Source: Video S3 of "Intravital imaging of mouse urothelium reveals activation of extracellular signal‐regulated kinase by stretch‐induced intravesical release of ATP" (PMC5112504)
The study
The authors image the bladder wall of living, anaesthetised female mice by two-photon microscopy through a vacuum-stabilised window. The mice express a FRET biosensor for ERK activity, used to study how the bladder lining (urothelium) responds to raised pressure inside the bladder.

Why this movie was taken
To mimic pressure rises in obstructed voiding. In an Eisuke-NLS-FVB mouse (nuclear sensor EKAREV-NLS, FVB/N background), bladder pressure was held at 15-20 cm H2O and intermittently raised to 100 cm H2O for 1 min, at 9-min intervals, using a saline bottle. Single panel of urothelium; the sensor marks nuclei. Colour is the FRET/CFP ratio (printed range 0.5-1.5): warm means higher ERK activity, cold lower; brightness follows CFP signal. The printed clock (h:min:s) runs from -00:15:14 to 03:00:45, about 3 min per frame; zero is presumably the first pressure load, but this is not stated. Scale bar 50 µm.

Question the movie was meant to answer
Does ERK activity in urothelial cells change with intermittent high bladder pressure, and if so, when and in which cells?

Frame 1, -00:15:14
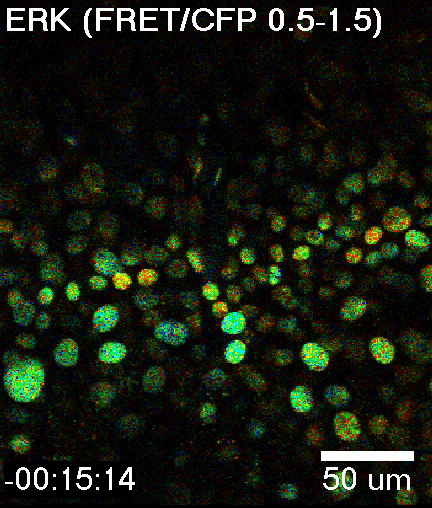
The urothelium is the stretchable barrier lining the bladder. Small basal cells sit on the lamina propria, intermediate cells lie above them, and large, often polyploid umbrella cells face the urine. As the bladder fills, the layer thins and spreads. In other work, stretched urothelium releases ATP and activates EGF receptors, which can signal through Ras, Raf and MEK to ERK. Here, active ERK phosphorylates the nuclear EKAREV sensor and raises its FRET/CFP ratio, so each nucleus reports its own cell's kinase activity. The experiment asks whether repeated one-minute pressure loads drive this pathway, and in which layer.

The optical plane probably cuts the curved wall obliquely. A few thin, elongated nuclei, likely stromal, give way to crowded nuclei about 8–10 µm wide, probably basal, then to sparser nuclei of about 13–16 µm, probably intermediate cells. One nucleus of roughly 20 µm may belong to an umbrella cell.

At this point, presumably before the first load, ERK activity is mostly low to moderate but uneven. The larger nuclei are mainly at low to middle ratios, while scattered small ones are distinctly higher than their neighbours, so some cells already signal at holding pressure. Ratios in dim nuclei are too noisy to rank.

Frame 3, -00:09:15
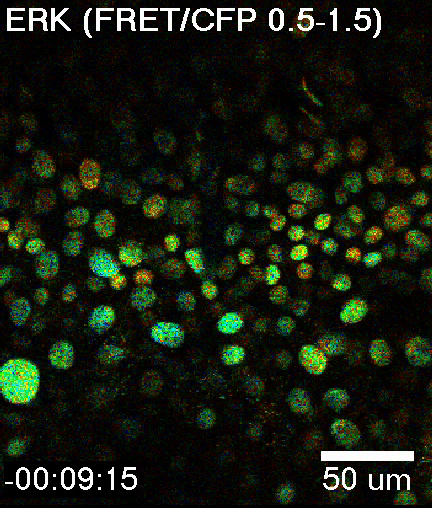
Before the presumed first load, the urothelium holds its baseline: over six minutes no layer shows a coordinated rise or fall in ERK activity. The putative umbrella cell and most of the large, probably intermediate cells stay at low to middle sensor ratios. A neighbouring pair of small, probably basal cells keeps a ratio well above those around it. Such persistence points to lasting differences between cells, perhaps in local growth-factor signalling or phosphatase activity, and not to noise or to a shared response to pressure.

More nuclei have become visible on the stromal side, two thin stromal nuclei have faded, and several luminal-side nuclei have dimmed. The wall has probably shifted slightly relative to the focal plane, so newly bright nuclei need not be newly activated cells. Some of those on the stromal side are about 12–16 µm across, so the size-based layering in the first note is less tidy than it suggested.

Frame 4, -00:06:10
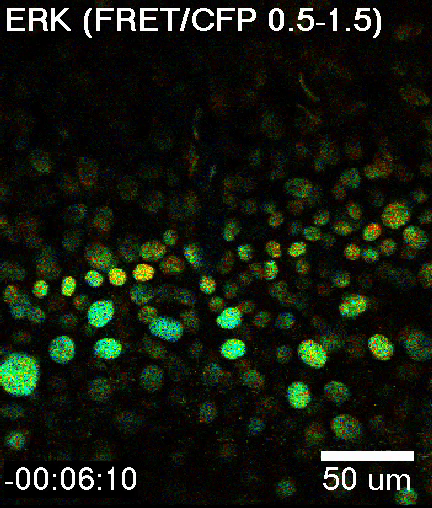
The urothelium still shows no shared ERK response, as expected if pressure has not yet been raised. The high-ratio pair of small, probably basal cells stays above its neighbours for at least three more minutes. The putative umbrella cell and the nearby large, probably intermediate cells keep low to middle ratios. The umbrella nucleus reads marginally lower, too little to call a fall in kinase activity.

The wall has shifted again relative to the focal plane: stromal-side nuclei have dimmed, faint thin nuclei, probably stromal, have appeared, and a file of five small nuclei is now sharp, with the pair at one end. This file looks like the basal layer cut edge-on, which partly restores the size-based layering. Its cells range from middle to high ratios, so even apparent neighbours in one layer differ in ERK activity. Local ligand supply or cell state could explain that, but the movie cannot tell which.

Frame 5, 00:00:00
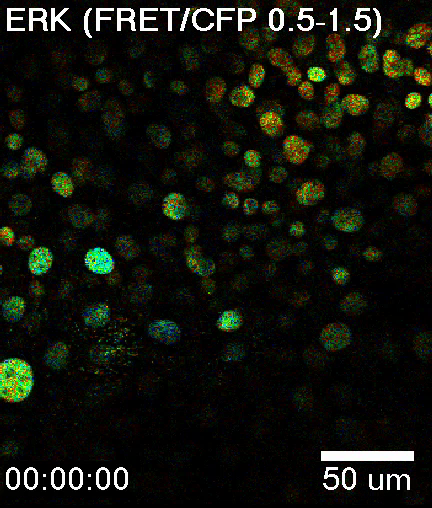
The bladder wall has moved or changed shape, as it might when pressure first stretches and tilts it, but ERK activity shows no clear shared rise. Rounded, probably urothelial nuclei now fill the side where thin stromal nuclei lay. A large nucleus with a low-to-middle ratio sits near the position of the small-cell file, and the luminal side has emptied. The plane therefore probably cuts nearer the lumen there. Drift of the window could do the same, and the load itself is not visible.

Two large, probably intermediate nuclei that seem to have stayed in place keep low to middle ratios. The putative umbrella cell reads slightly higher, but one small step is not yet a response; ERK activation through receptors and kinases usually takes minutes to build.

On the former stromal side, many nuclei have middle to high ratios, some about 14 µm across, so higher activity is not confined to the smallest cells. They are newly in plane and have no baseline. The high-ratio pair can no longer be followed.

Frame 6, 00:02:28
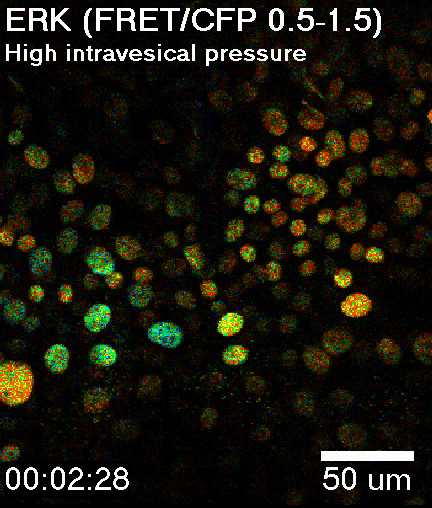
ERK activity is now rising in many urothelial cells, in the first frame marked as high pressure. The putative umbrella cell, still in place, goes from a middle to a distinctly high sensor ratio, far beyond its baseline wavering. One nearby probably intermediate nucleus rises moderately, and on the other side several small, probably basal nuclei and one larger nucleus, apparently the same cells, also move up. The response therefore seems to span layers, but unevenly: another large intermediate nucleus stays low in the same plane, which argues against a uniform optical shift.

A rise within about 2.5 minutes fits rapid signalling through existing proteins, perhaps stretch-released ATP or EGF-receptor ligands feeding Ras–Raf–MEK, though the movie does not identify the trigger.

More small nuclei, and thin, probably stromal ones, are in plane, perhaps because the stretched wall has thinned or moved; newly visible cells lack a baseline. Since the zero frame carried no pressure mark, its wall shift probably preceded the load.

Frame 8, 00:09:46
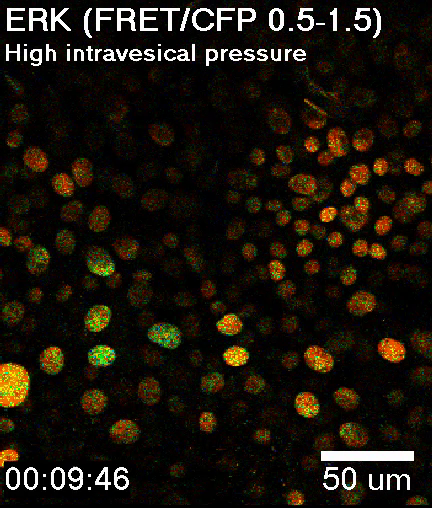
ERK activation is spreading to slower-responding urothelial cells. The putative umbrella cell stays high throughout, while several probably intermediate nuclei below it catch up: one beside it climbs from a low-to-middle to a high sensor ratio, and a pair nearer the middle also rises further. The large elongated nucleus that stayed low after the first load is still low at about 5.5 minutes but reaches a middle ratio now, roughly two thirds of the way to the level of its faster neighbours' slowest members, so cells differ mainly in delay. Many small, probably basal nuclei are now uniformly high, including some that had been low to middle.

A one-minute load should be over between these frames, so the high mark probably denotes the loading series and not the pressure at each moment. Activity that outlasts the load suggests continued signalling, perhaps by released EGF-receptor ligands passing between cells, though a second load near nine minutes could explain part of the later rise.

The luminal side dimmed, then refilled with high-ratio nuclei as the plane shifted; most of those newly in plane lack a baseline.

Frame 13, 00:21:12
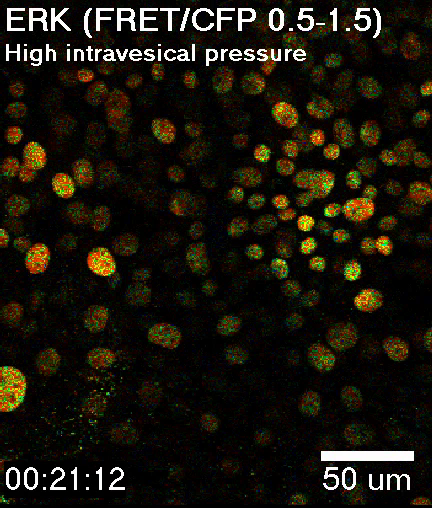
ERK activation reaches the last slow responders while the faster, small cells begin to ease off. The large elongated, probably intermediate nucleus that lagged after the first load climbs from a middle to a middle-to-high ratio by about 12–15 minutes and then holds; a lagging neighbour keeps rising until about 21 minutes. These cells were therefore delayed, not unresponsive. The gradual rise could reflect accumulating ligand or slow relief of phosphatase inhibition; a second load may also contribute.

The putative umbrella cell stays high. Many small, probably basal nuclei slip from near-uniformly high to mixed middle-to-high ratios, starting around 15 minutes, with the largest step between 17 and 21. They stay bright as they fall, so this is probably real deactivation. Receptor internalisation or ERK-induced phosphatases commonly curb such signalling. The early-responding intermediate pair also reads lower, though it has dimmed.

Between 17 and 21 minutes, rounded nuclei replace the thin, probably stromal structure, so the wall moved, perhaps with another load. These newcomers lack a baseline.

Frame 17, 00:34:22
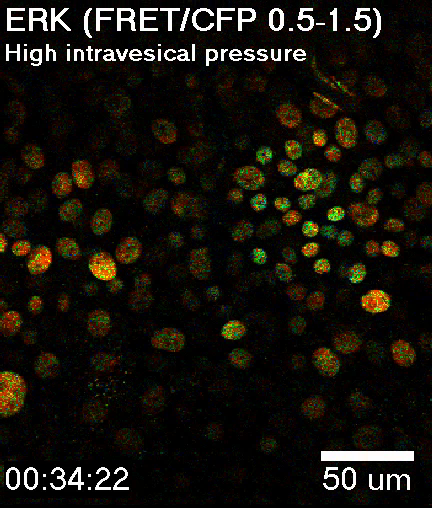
ERK activity is now diverging by cell size: many small, probably basal cells ease down while most larger cells hold theirs. Around the small-cell cluster, sensor ratios sink to their lowest at about 30 minutes, when nearly half of the nuclei are clearly below the rest, and they have begun to turn up again by 34. Several of these nuclei are still bright at the low point, which argues against dimming as the cause. A few small neighbours stay high throughout, so the decline is not uniform.

The putative umbrella cell and several large, probably intermediate cells remain high, and the former slow responder keeps roughly the level it had gained. The early-responding touching pair is an exception: it bottoms out at about 24–27 minutes, then partly recovers by 34. It is dim at the low point, but equally dim large neighbours stay high, so the dip is probably real. Negative feedback or receptor internalisation may act sooner in some cells, or ligand may persist nearer others; the movie cannot separate these.

If loads continue every nine minutes, no separate pulse per load is resolved. The wall shifts near 30 minutes and again by 34, when thin, probably stromal structures return, so the newly visible and lost cells cannot be compared.

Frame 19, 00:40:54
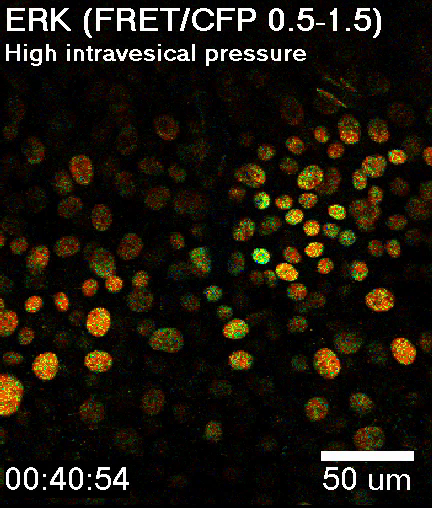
The small, probably basal cells regain ERK activity, so their earlier decline was reversible. Around the cluster, several that had slipped to middle or low-to-middle sensor ratios now read middle-to-high; the recovery is spread over the whole interval, already under way by about 38 minutes. At least two stay low to middle, one of them bright; both had been high at about 10 minutes, so they are recovering late, not failing to respond. With nine-minute spacing, a load would fall near 36 minutes, so this could be renewed ligand release acting on cells whose receptors have partly recovered. Without a pressure trace that remains a guess.

The putative umbrella cell stays high. Three probably intermediate neighbours climb from middle-to-high to high; they also brighten, so a small part of that shift may be optical. The elongated former slow responder stays at a middle ratio, still well above its level before loading, which argues against a uniform artefact. A bright, high-ratio nucleus seems to slide out of plane over a lower-ratio one, so its loss is not deactivation, and small high-ratio nuclei sharpen around it.

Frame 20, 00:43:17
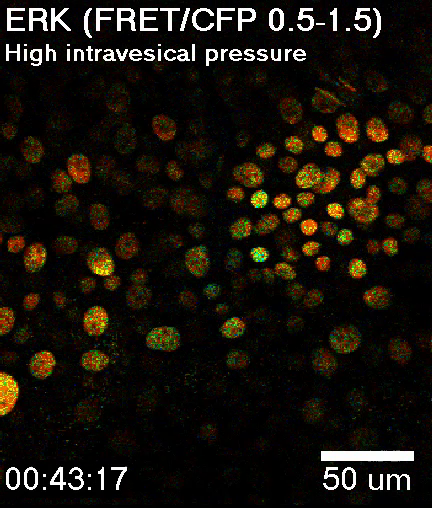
The urothelium holds its ERK activity with no new shared rise or fall. If loads come every nine minutes from about zero, this interval lies between those near 36 and 45 minutes, so the pathway is outlasting each brief stimulus. In the basal-sized cluster most nuclei keep the middle-to-high sensor ratios they recently regained, and a few edge up. One bright small nucleus remains low to middle beside high neighbours. It had been high at about 10 minutes, so its lag suggests a longer refractory period, perhaps from receptor loss or phosphatase activity, since its neighbours probably share the same stretch.

The putative umbrella cell stays high. Two bright, probably intermediate nuclei near it read slightly lower, perhaps early easing, but they also dim. Elsewhere on the luminal side, several high-ratio large nuclei fade while a large nucleus of middle ratio stays visible among them. That is mainly exchange as the wall shifts, so the apparent loss of luminal activity should not be read as deactivation.

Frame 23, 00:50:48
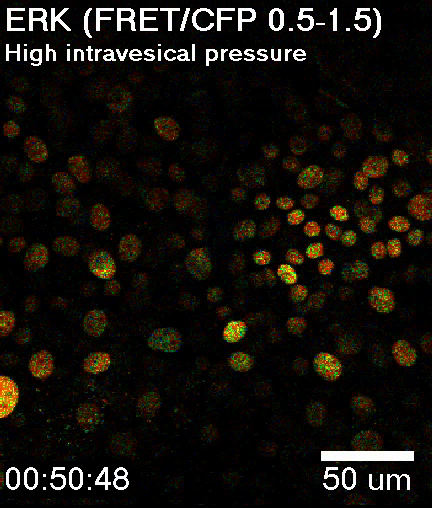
The urothelium keeps ERK broadly active across another likely load (near 45 minutes if spacing is nine minutes), without a new shared pulse. Two small, probably basal cells that had dropped well below their neighbours recover: both climb over this interval, one of them still clearly low at about 45 minutes, and both reach middle-to-high sensor ratios. They dim somewhat, but one is still bright when it reads high, so the rise is probably real. Since both had been high soon after the first load, they had been refractory and have now recovered. Some small neighbours ease slightly, so the cluster is becoming more even.

The putative umbrella cell stays high, while the large elongated, probably intermediate cell that had responded slowly to the first load drifts down to a low-to-middle ratio. It gives up over a third of its earlier gain but stays above its level before loading, so cells lose activity at different times even as loading continues.

The wall shifts near 47 minutes and largely returns. High-ratio nuclei brighten on the stromal side and then fade, while luminal-side nuclei do the reverse. This is plane exchange, perhaps load-related bladder motion, and not activation moving between layers.

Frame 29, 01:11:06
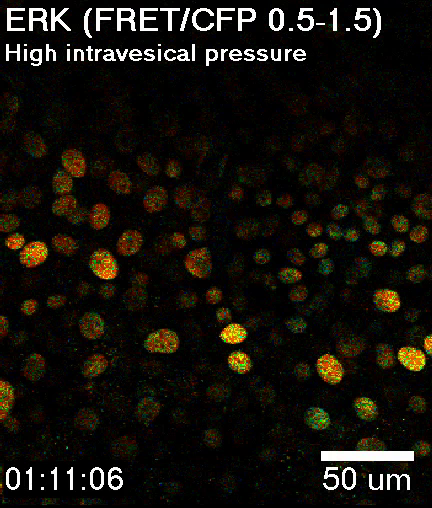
ERK activity shifts in opposite directions by cell size: several large, probably intermediate cells regain activity while the small, probably basal cells slowly lose it. The large elongated cell, the slow responder to the first load, falls to low-to-middle at about 57 minutes and then climbs back to a middle-to-high sensor ratio by 67–71, so this is a dip and rebound and not a first response. The touching intermediate pair dips by about 62–64 minutes, then rebounds to high by 71. One was already bright at its low point, so dimming does not explain the dip. Other large cells further along rise similarly. With nine-minute spacing, a load near 63 minutes could have restarted signalling as earlier activity waned, but no pressure trace confirms this.

In the small-cell cluster, ratios ease gradually from about 50 minutes, recover briefly near 67, and by 71 about a quarter of the nuclei are clearly lower. They also dim, but the early part of the fall occurs without dimming, supporting some real deactivation, perhaps through phosphatases or receptor loss.

The wall shifts near 62 minutes, and by 71 the putative umbrella cell is leaving view, so its slight fall is unreliable.

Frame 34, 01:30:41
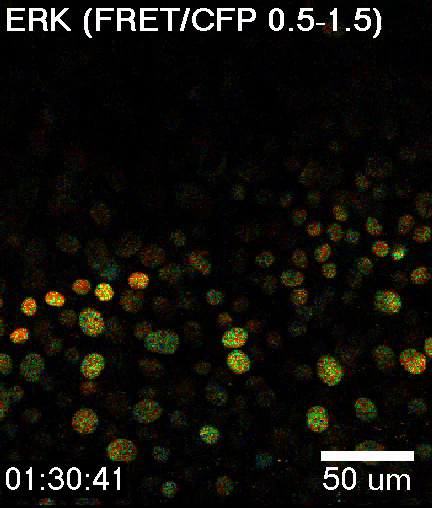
ERK activity begins to fall in many of the larger, probably intermediate urothelial cells as the loading series ends; the pressure mark is gone by 01:21:33. One bright large nucleus slips from a high to a middle-to-high sensor ratio by then and is lower still three minutes later, without dimming. Most other large nuclei that can be followed across the interval are lower at its end, and the elongated slow responder comes down to a middle ratio. Without new stretch, receptor–Ras–MEK input probably wanes while phosphatases remove ERK activity; the gradual, uneven fall suggests that residual ligand or feedback differs between cells.

The small, probably basal cells follow later and more weakly. In their cluster, several low nuclei have recovered to middle-to-high by 01:21, so their previous decline was again reversible, but from about 01:27 more of them fall than rise. A file of high-ratio small nuclei sharpens near the large cells at about 01:27, after a wall shift. A few were already faintly visible with high ratios, so this is largely plane exchange, not sudden activation.

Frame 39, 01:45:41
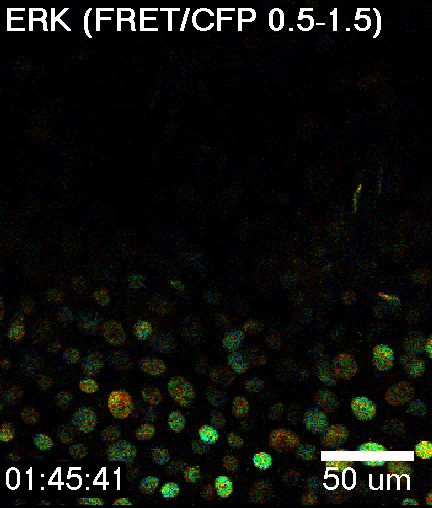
ERK activity now falls across the whole urothelium, in large and small cells alike, about 25 minutes after the high-pressure mark disappeared. Every large, probably intermediate nucleus that can be followed is lower than 15 minutes ago, and so are nearly all of the small ones. The touching pair goes gradually from middle-to-high to low-to-middle sensor ratios, already close to its level before loading. It also dims late, but the fall began while it was bright. Different large cells pass the halfway point of their fall between about 01:30 and 01:46, so shutdown is shared but not synchronous. The slow decay fits waning receptor input with phosphatases removing ERK activity.

The file of small, probably basal cells stays high until about 01:33. One then drops to middle by 01:36 while still bright, others follow as the file fades, and the other small-cell cluster was also falling before it left the plane.

One large nucleus sharpens into view with a high ratio and keeps it. It was already high when faint, so this is plane exchange, but it shows that shutdown is uneven.

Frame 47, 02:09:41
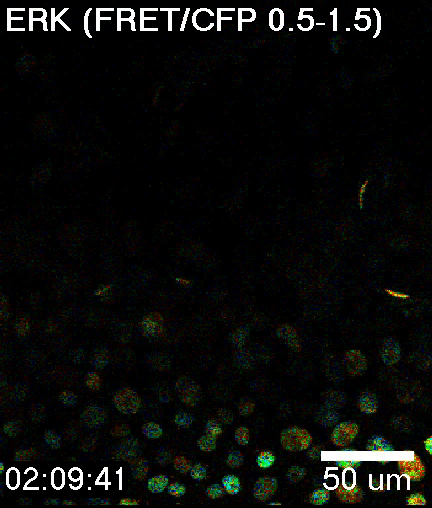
ERK shutdown completes in most urothelial cells: by about 02:00–02:06 the tissue is back at, or slightly below, the sensor ratios seen before loading. The touching pair, the elongated slow responder and several large, probably intermediate neighbours, which can be followed in place from the start, all return to within about 0.1 of their own starting ratios. The small, probably basal cells also come down. The thin, probably stromal nuclei keep a steady high ratio over the same minutes, which argues against an optical shift of the whole image. The response therefore reverses over roughly 40 minutes once the loads stop, as expected if stretch-dependent receptor input lapses and phosphatases prevail.

A few cells hold out. A large nucleus, apparently the high-ratio one that had sharpened into view by 01:45, stays high until about 01:57 and is lower at 02:06 while still bright. A neighbour further along stays relatively high until at least then, so local input or phosphatase activity probably differs between cells.

The dimmer tissue at 02:00 and again now is mainly a change of plane: the earlier view returns at 02:06, and the high-ratio large nucleus at the luminal edge is newly sharp, not newly activated. Since the wall moves like this without marked loading, perhaps through spontaneous bladder contraction or filling, links between wall shifts and individual loads are weak.

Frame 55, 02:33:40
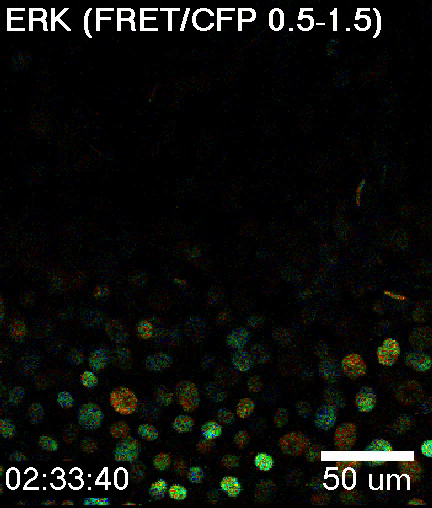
Most of the urothelium stays near its pre-load level of ERK activity, but a subset of the larger, probably intermediate cells rises again, more than an hour after the high-pressure mark disappeared. One large nucleus near the lumen climbs from a middle-to-high to a high sensor ratio by 02:21–02:24 and is still high at 02:30. The nucleus that had held out longest returns from middle-to-high to high by about 02:27. Further along, a large nucleus that had fallen to low-to-middle by 02:06 climbs gradually to middle-to-high, from about 02:18 onward, though it is dim for part of that time. Adjacent large nuclei and most small, probably basal nuclei stay low to middle, and the thin stromal nuclei hold steady, which argues against a uniform optical shift.

Shutdown is therefore not one-way in every cell. Spontaneous ERK pulses occur in other epithelia, such as mouse epidermis (PMC4337632) and intestine (PMC5988836); here, residual ligand or unmarked bladder contraction could also restart signalling. Similar rebounds during loading need not each reflect a load. The late brightening of many nuclei is mainly a plane shift.

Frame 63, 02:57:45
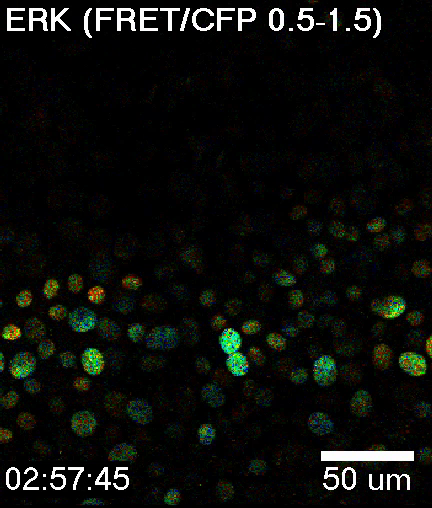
ERK activity rises again in many small, probably basal cells, while most large, probably intermediate cells stay at their pre-load level, more than ninety minutes after the high-pressure mark disappeared. The small cells climb from low or middle to middle-to-high sensor ratios, at different times between about 02:36 and 02:54. Several do so without brightening, and one while dimming, so the rise is not just optical. The large cells around them do not follow, and the touching pair stays low even as it becomes very bright. The tissue thus returns to a pattern like that before loading, with small cells above large ones. Loads are no longer marked, so this looks like spontaneous basal-layer signalling or residual ligand, and not a new pressure response.

The two high-ratio large cells change little: one holds until about 02:51 and then reads lower as it dims, and the other stays middle-to-high to high. A large neighbour of the second brightens but gains only slightly in ratio.

By 02:45 the thin, probably stromal nuclei give way to small, probably basal ones, so the plane probably cuts nearer the lumen. The file among them reads middle to high, but it came into plane late, so its rise is less certain. The luminal-side high-ratio nuclei fade with this shift, which is not deactivation.

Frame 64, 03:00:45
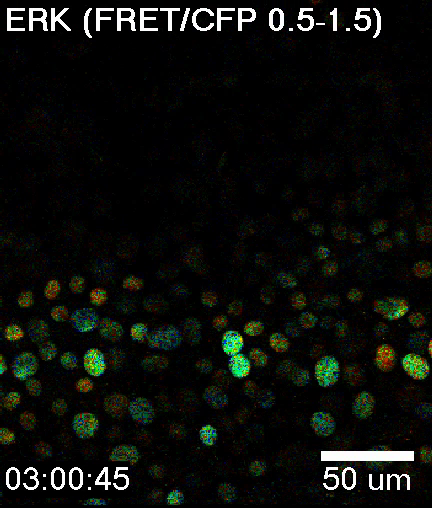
The urothelium ends the recording with ERK activity still mixed from cell to cell and no shared change over these last three minutes. The file of small, probably basal cells keeps middle-to-high sensor ratios, while the bright touching pair and several large, probably intermediate cells stay low to middle. Neighbours that presumably share the same pressure therefore still differ in receptor input, phosphatase activity or local ligand.

One large nucleus brightens with a high ratio, but it was already high when faint, so it has mostly moved into the plane. Another bright nucleus nearby dims as its outline merges with an adjacent one, again probably plane exchange. A third, near the tissue edge, reads slightly lower while bright, too small a step to call deactivation.

Across the movie, ERK activity rises within minutes of the first pressure mark, stays raised through the loading series with cell-by-cell dips and rebounds, and returns to its starting level within about 45 minutes of the mark's disappearance. The touching pair, which keeps its place from the first frame to the last, ends at the same low ratio it had before loading. Matching the fluctuations in between to individual loads would need a pressure trace.

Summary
The urothelium stretches as bladder pressure rises. In other work, stretch releases ATP (PMC4944198) and activates EGF receptors, which can drive Ras–Raf–MEK–ERK signalling; this movie reports only the ERK output. Before loading (-00:15 to 00:00), most large nuclei had low-to-middle sensor ratios (about 1.0 on the printed scale), and small, probably basal cells were somewhat higher (about 1.1). By 00:02:28 the putative umbrella cell, most small cells and about half of the large ones had risen; by 00:09:46 the typical nucleus read about 1.3. The slowest large cells joined by about 00:10–00:15. ERK stayed raised through the series, with dips and rebounds in individual cells: small cells eased by 00:30 and recovered by about 00:41, a touching large pair dipped at 00:24–00:27, and the slow elongated cell dipped near 00:57. After the pressure mark disappeared (by 01:21:33), activity fell across the tissue, first in large and then in small cells, and was back at its pre-load level by about 02:00–02:06. From about 02:20 a few large cells, and after 02:36 many small ones, rose again. The touching large pair, which keeps its place throughout, ends at its starting ratio.

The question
The movie largely answers it. ERK activity rises within minutes of the first pressure mark (00:00:00 against 00:02:28), in the putative umbrella, probably intermediate and probably basal cells, and nearly every nucleus that can be followed takes part. It stays raised for the whole series and reverses over roughly 40 minutes afterwards: between 01:30 and 01:46 all of the large nuclei that can be followed, and nearly all of the small ones, fall. Thin stromal nuclei hold steady from about 01:45 to 02:30, over much of the return to baseline, so that return is not an optical drift. The movie does not resolve a pulse for each load, because there is no pressure trace and sampling is about three minutes. Layers are inferred from size, and no unloaded control shows that pressure is the cause, although in a companion movie of the study cultured urothelial cells held stretched also gain ERK activity within about 9–12 minutes.

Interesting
1. Cells respond with different delays. The putative umbrella cell and most small cells are more than half-way up by 00:02:28, while five of seventeen large nuclei are not until 00:09:46. Ligand may spread between cells, or thresholds may differ. I am confident of the delay, but not of its cause. Tracking cells in three dimensions with layer markers, with and without EGF-receptor or ATP-receptor blockers, would test this.

2. Cells dip and recover while loading continues: the small, probably basal cluster (about 00:15–00:41), the touching large pair and the elongated large cell, each at its own time. This could be negative feedback followed by restimulation. Confidence is moderate to high that the dips are real, since they are seen in cells that stay in place and exceed any effect of dimming. Single versus repeated loads with a recorded pressure trace, and phosphatase inhibition, would test the cause.

3. After the tissue has returned to its pre-load level, many small cells rise again (about 02:36–02:54) while most large cells do not. This suggests spontaneous activity in the basal layer, as seen in other epithelia (PMC4337632). Confidence is moderate, since the plane also shifts then. Faster volumetric imaging, unloaded controls, MEK inhibition and a non-phosphorylatable sensor would separate signalling from optical effects.

